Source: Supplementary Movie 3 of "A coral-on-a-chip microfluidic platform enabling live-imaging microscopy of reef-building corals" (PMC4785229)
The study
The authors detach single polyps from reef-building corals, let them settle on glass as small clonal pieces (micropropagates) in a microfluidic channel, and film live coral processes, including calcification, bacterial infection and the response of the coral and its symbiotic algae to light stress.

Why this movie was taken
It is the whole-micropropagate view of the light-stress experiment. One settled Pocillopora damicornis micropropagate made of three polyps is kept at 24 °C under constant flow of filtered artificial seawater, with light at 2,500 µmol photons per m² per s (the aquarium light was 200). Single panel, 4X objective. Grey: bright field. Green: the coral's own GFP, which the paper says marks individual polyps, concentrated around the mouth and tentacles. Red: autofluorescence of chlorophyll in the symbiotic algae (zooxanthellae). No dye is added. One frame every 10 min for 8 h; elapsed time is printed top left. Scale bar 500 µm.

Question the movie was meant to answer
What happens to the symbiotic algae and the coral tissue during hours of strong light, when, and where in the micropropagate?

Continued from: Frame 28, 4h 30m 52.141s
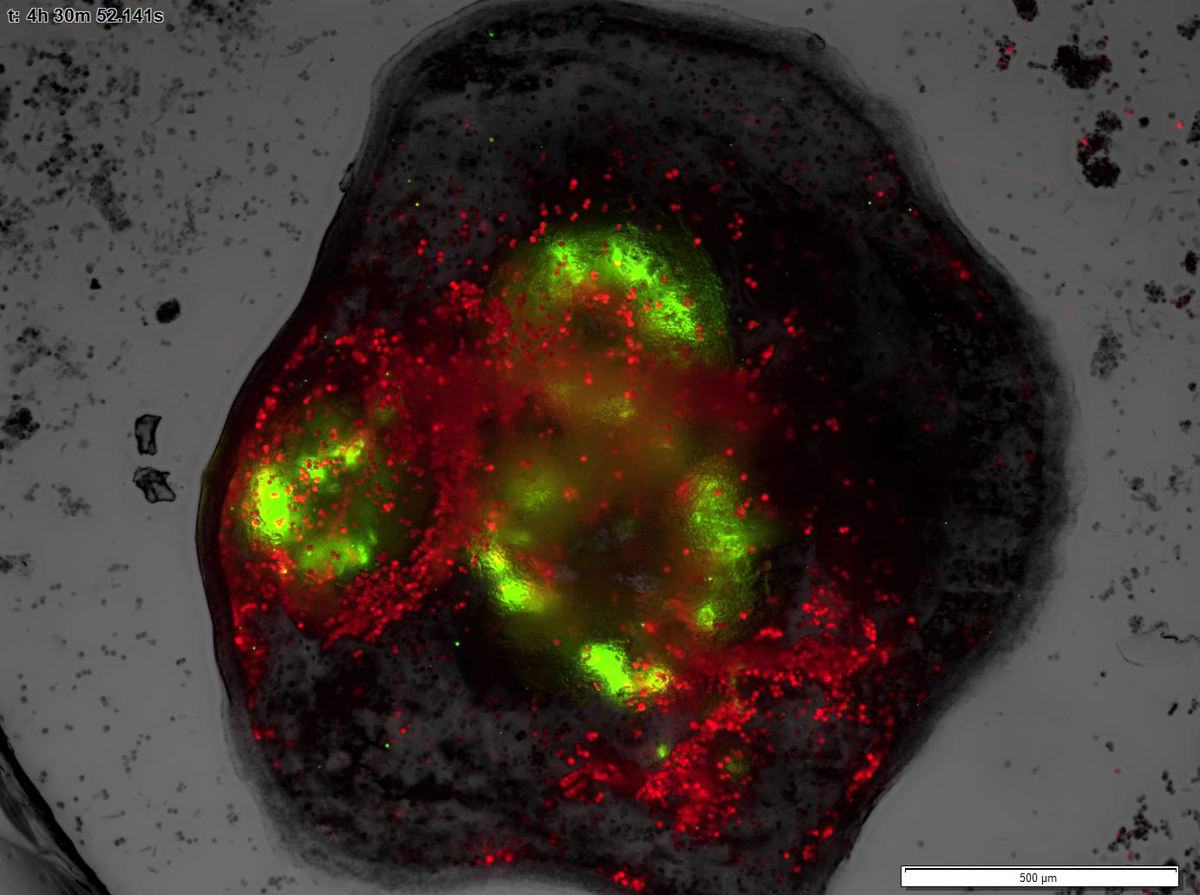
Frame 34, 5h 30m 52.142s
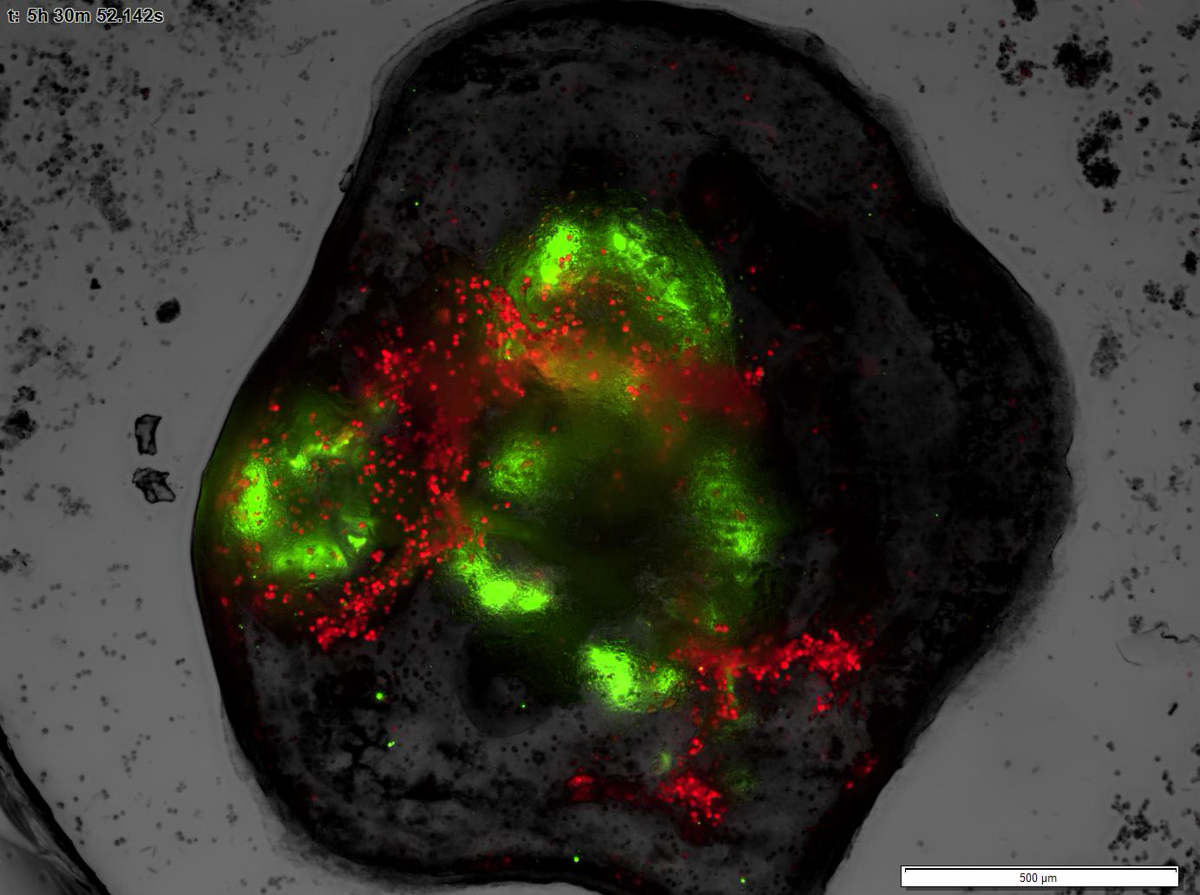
The partnership is now failing in the polyps too, as algal fluorescence drains from tissue that had stayed stocked. The central polyp loses nearly three quarters of its hazy chlorophyll glow over the hour, leaving host GFP almost alone. Around the edge polyp the signal halves steadily; in the last 10 min the algae on its outer side also blur as the polyp swells and its margin moves out by roughly 10 µm. The brightest algae left are in the bridge between polyps and in narrow strands at lower right, perhaps folds or canals where tissue is thicker and self-shaded.

Algae still reach the glass, now mostly dark on arrival: a dark aggregate drifts past the old clumps at 5 h 20 min, a small, faintly fluorescent cluster settles beside them by 5 h 30 min, and algal cover there grows by about a quarter. Expulsion therefore probably continues, of cells that have already lost fluorescence. Many dark, algae-sized bodies also persist in the cleared coenosarc, so chlorophyll loss or quenching inside the tissue probably contributes.

Host GFP rises by about another quarter, while patches at the central polyp's flank fade at 4 h 50 min and recover with movement. The rim darkens again and the outline holds, so bleaching outpaces any visible tissue loss.

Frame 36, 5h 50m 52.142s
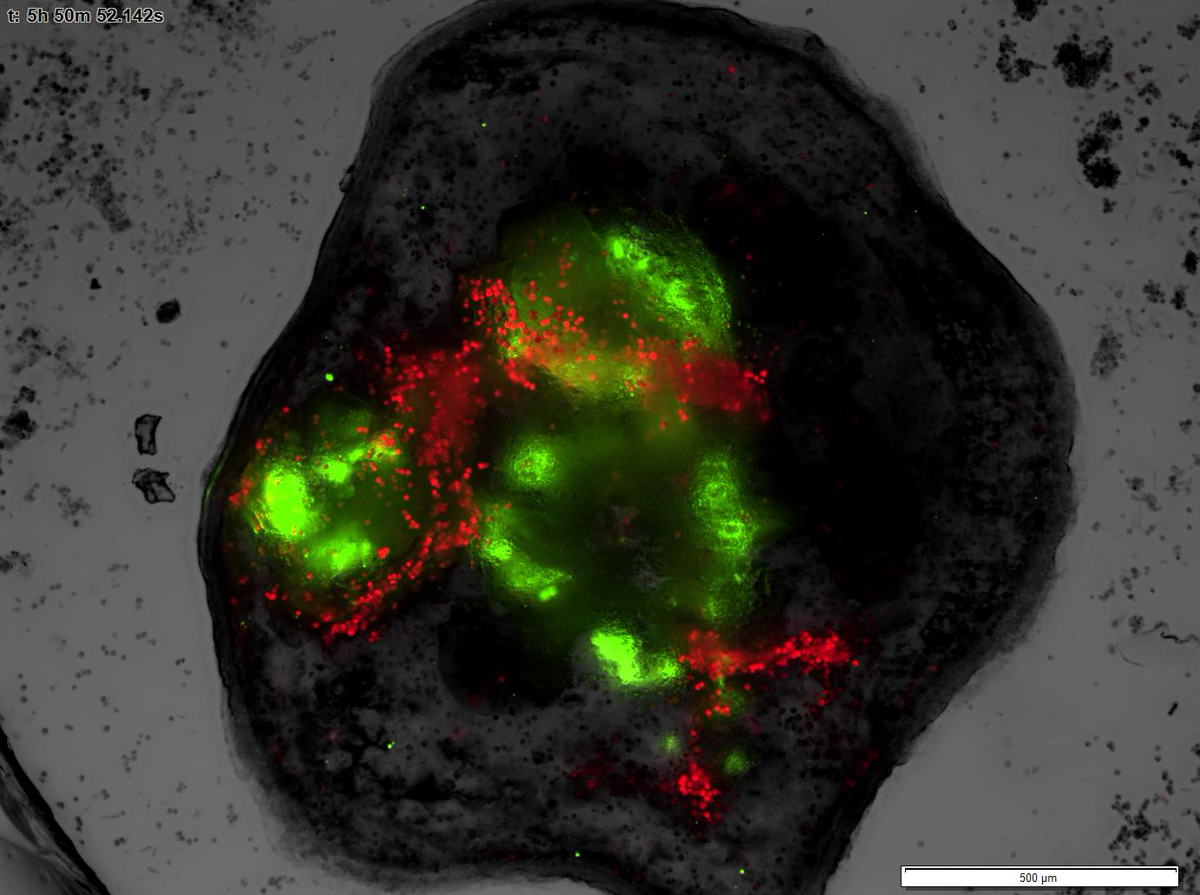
The host is contracting again while its last algal refuges shrink. By 5 h 40 min the edge polyp's GFP-rich ring draws into compact bright masses and its pale interior closes over, consistent with tentacles and oral tissue folding inward. The margin beside it pulls in by roughly 10-15 µm and the rim turns broader and paler, probably the same kind of contraction or deflation seen earlier. As the polyp closes, some fluorescent algae on its outer flank come back into focus, so part of their earlier blurring was tissue movement. In the upper polyp, GFP on the side nearer the bridge fades only in the last 10 min while the far side stays bright, so a local movement is likelier than pigment loss.

Algae persist in the bridge and the lower-right strand, but the group nearest the colony's lower margin shrinks to a small bright clump with only faint haze beside it. No new clump settles outside, so dimming in place or refocusing fits better than a visible burst of expulsion.

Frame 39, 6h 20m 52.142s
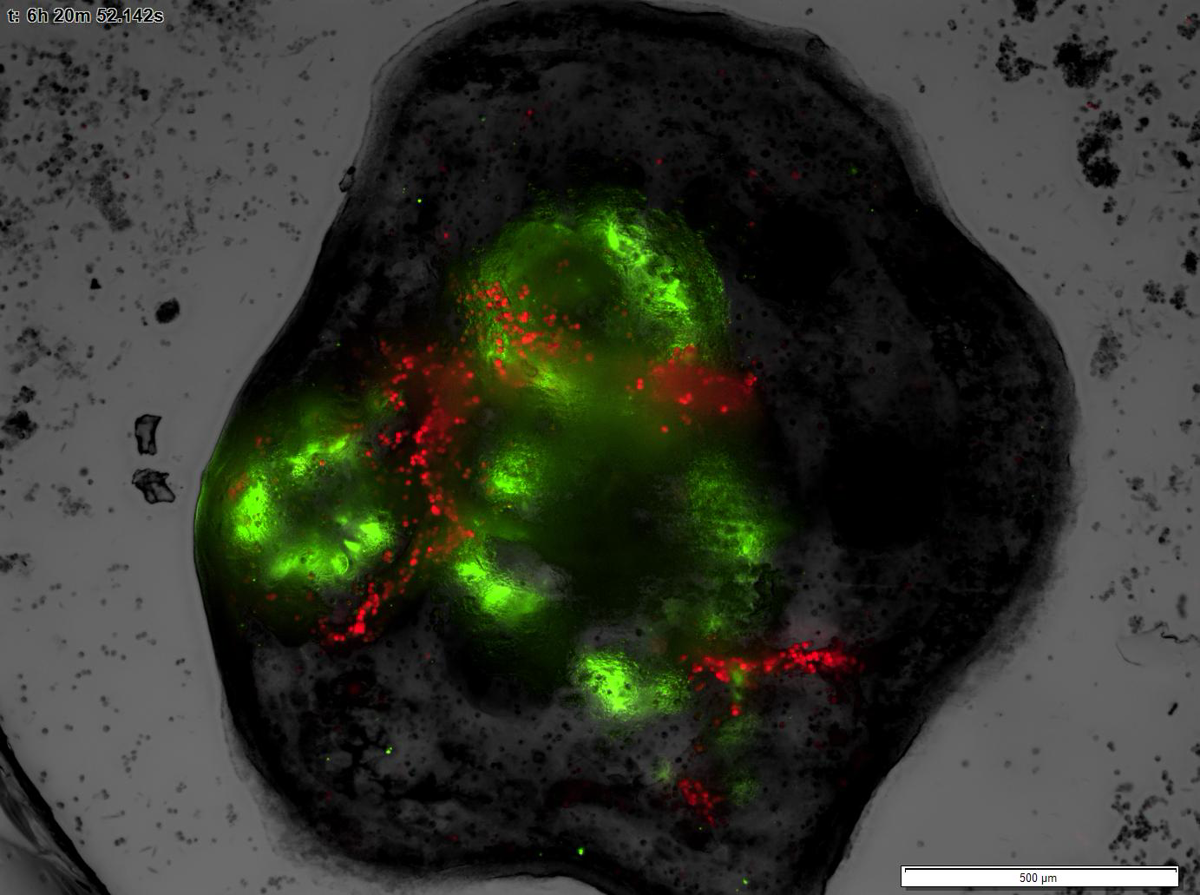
The last algal refuges around the polyps are draining gradually, while the host can still open and close its polyps. Across the half hour, fluorescent algae thin along the bridge, inside the edge polyp and on the upper polyp's bridge side, leaving more scattered cells and roughly halving what remained of the colony's chlorophyll signal. No new clump settles outside, and dark, algae-sized bodies persist in the cleared coenosarc. Chlorophyll loss in place probably contributes, though flow could remove expelled cells. At lower right, a narrow strand and a smaller group near the margin still hold bright algae.

The edge polyp reopens mainly in the last 10 min: its compact GFP masses spread into a ring of small projections, probably tentacles, around a paler centre, and the margin beside it relaxes outward by roughly 10 µm. This supports contraction behind its earlier closure. The upper polyp's GFP also becomes a fuller ring, so the host tissue remains responsive and attached despite advanced loss of algal fluorescence.

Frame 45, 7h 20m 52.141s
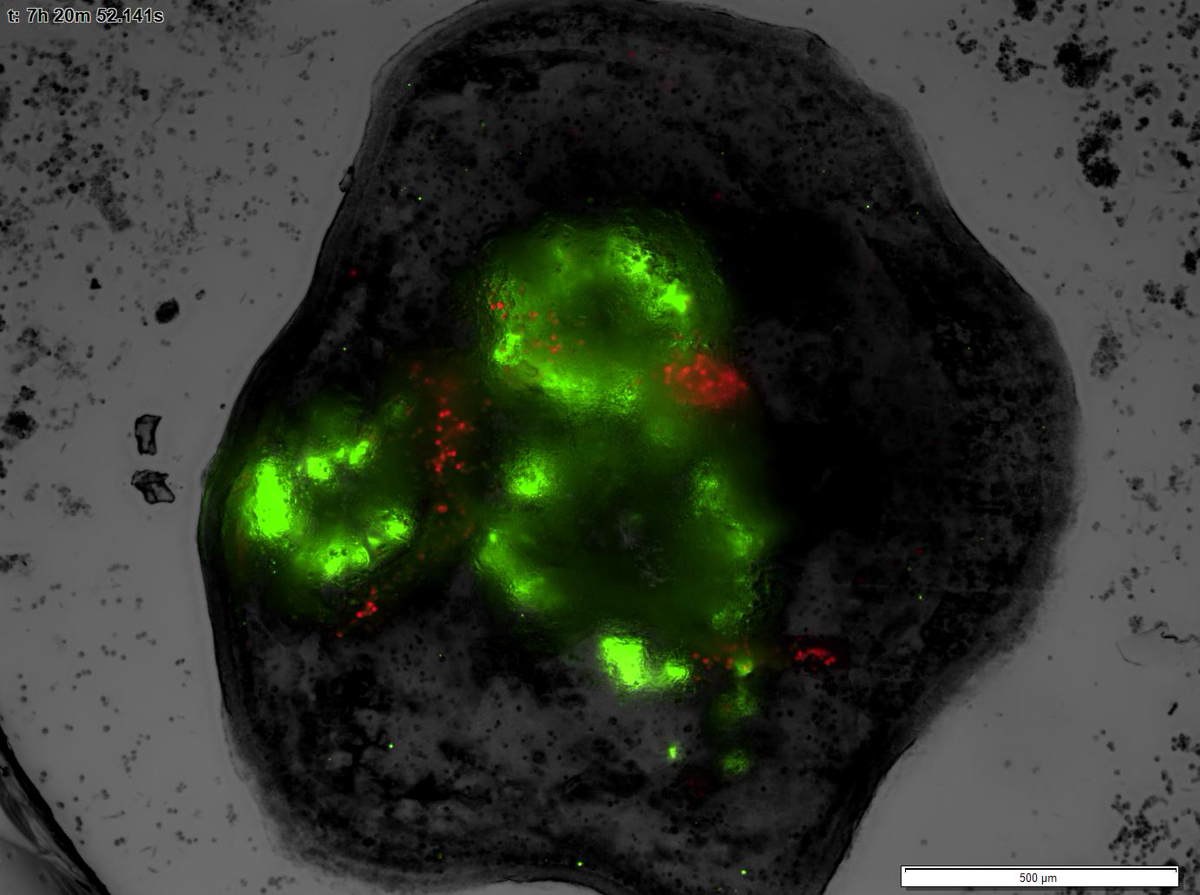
The coral is approaching near-complete loss of algal fluorescence, with the last refuges fading cell by cell while host tissue stays intact and can still inflate. The lower-right group near the margin dims first, mostly by 6 h 50 min. Algae along the bridge, on the upper polyp's bridge side and in the lower-right strand thin steadily to scattered cells by 7 h 20 min. No new clump appears outside, so chlorophyll loss inside the tissue remains plausible, although single expelled algae could wash away unseen.

One compact cluster, between the upper and central polyps on the side away from the bridge, remains bright. Its haze resolves into individual algae in the last 10 min, probably as tissue moves into focus; thickness or self-shading may protect them.

At 7 h the tissue around the edge polyp swells abruptly: the margin bulges outward by roughly 15-20 µm, and by up to 50 µm lower down, the rim thickens and darkens, and most of this relaxes within 10 min. Filling and emptying of the gut cavity would explain a change this fast and reversible. The edge polyp's GFP brightens, dims and brightens again with it, and the rim then turns paler and layered, as in earlier deflations, without sustained margin retreat.

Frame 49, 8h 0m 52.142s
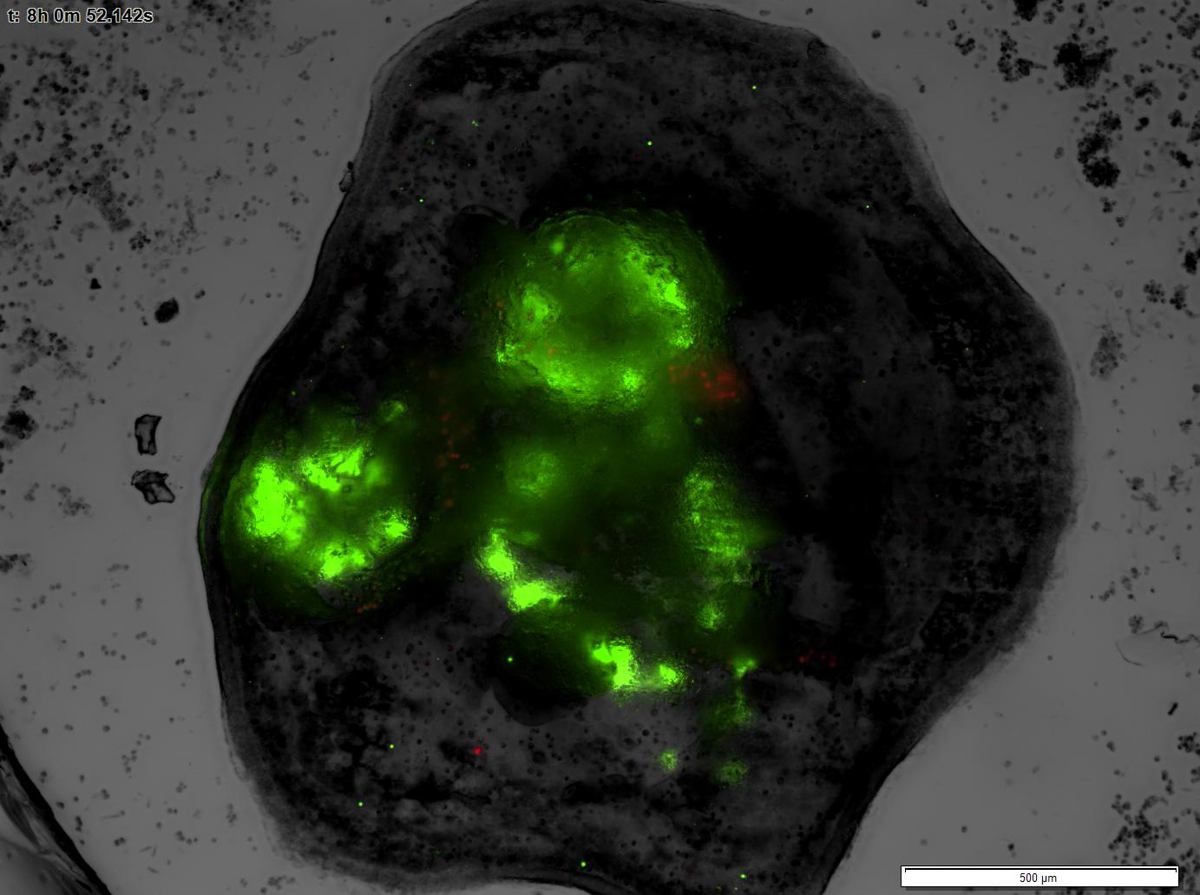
The last algal refuges now fade largely in place, leaving the partnership almost without chlorophyll fluorescence after 8 h, at about 1% of the starting level. Along the bridge, a row of algae keeps roughly the same arrangement while its cells dim step by step, favouring pigment bleaching or quenching within the tissue over expulsion. The compact cluster between the upper and central polyps also fades, mostly after 7 h 30 min, so any protection there only delayed the loss. The lower-right strand is faint by 7 h 50 min, and no new clump settles outside. Dark, algae-sized bodies still dot the coenosarc, so low fluorescence does not mean that all the algae have left.

Host GFP stays bright and mobile: on the central polyp's flank it gathers into two compact patches by 7 h 50 min. Smooth, dark lobes beside the polyps, seen on and off earlier, change size and place between frames, perhaps tissue swelling or folding. The outline holds, so symbiont signal fails without visible tissue sloughing, though host health remains untested.

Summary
Three *Pocillopora* polyps share a continuous tissue sheet, the coenosarc, in which host cells house photosynthetic algae. Strong light probably overloads the algal photosystems, and the partnership loses its chlorophyll signal while the host stays attached. Chlorophyll fluorescence dips by nearly a fifth in the first 30 min, recovers by 1 h, then climbs to about twice its starting level at 2 h 10 min. It falls from 2 h 30 min, is back at the starting level near 4 h and ends at about 1% of it. Loss runs from the outside in: the upper and right-hand coenosarc halve from their peaks by about 3 h 20 min, the central polyp by 4 h 30 min, the edge polyp by 5 h 20 min, and the bridge and upper polyp by about 5 h 30 min to 6 h 10 min. From 2 h 50 min pigmented algal clumps collect outside and then darken on the glass, so the colony very probably expels some algae; smaller, mostly dark groups still arrive at 5 h 20 min to 5 h 30 min. Dark, algae-sized bodies remain in the coenosarc, and the last algae in the bridge dim without moving, so others probably lose fluorescence in place. Host GFP fluorescence rises about fivefold, mostly between 2 h 40 min and 5 h 20 min. The polyps keep contracting and reopening, the margin repeatedly swells and relaxes by tens of micrometres, and the outline otherwise holds.

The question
The movie answers this partly. Timing and place are clear: compared with 2 h, the frame at 3 h 50 min shows depleted outer coenosarc, 5 h 50 min shows bright algae confined around the polyps and in the lower-right strand, and 8 h shows almost none. The tissue contracts and relaxes but does not visibly slough or retreat. The mechanism is less clear. Clumps beside the colony at 3 h 50 min support expulsion of pigmented algae, while the bridge algae fading in position from 7 h 20 min to 8 h support loss of fluorescence in place, but no exit is seen and the share of each is unknown. Without a dim-light control, the movie cannot prove that light caused the changes.

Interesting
First, algal fluorescence dips, then doubles by 2 h 10 min, before the decline. Protective quenching followed by impaired photochemistry could produce this; contraction and refocusing may add to it, but the rise is gradual and present in thick and thin tissue alike. A small field in the paper's movie at lower light, 1,500 µmol photons per m² per s, also brightens before it fades. I am confident of the rise and unsure of its cause. Pulse-amplitude fluorometry with focal stacks could test it.

Second, algae around the polyps outlast those in the outer coenosarc by hours. In this species polyp tissue is about twice as thick as coenosarc (roughly 300 against 150 µm), and bleaching raises the light inside it, most of all in deep polyp tissue (PMC5258690). Self-shading that fails as neighbours are lost could explain the order; nearby GFP might also protect, but some long-lasting algae lie away from it. I am confident of the pattern, but the cause is a guess. Local light microsensors, confocal depth maps and GFP knockdown could test it.

Third, host GFP fluorescence rises as chlorophyll falls, and it emerges on the upper polyp's bridge side as algae thin there. Algal pigments absorb blue light strongly, so their loss could unmask GFP; new protein or tentacle posture could contribute. I am confident of the rise, but not of added protein. Dim-light controls, measurements in algae-free polyps, and GFP transcript and protein assays would help.

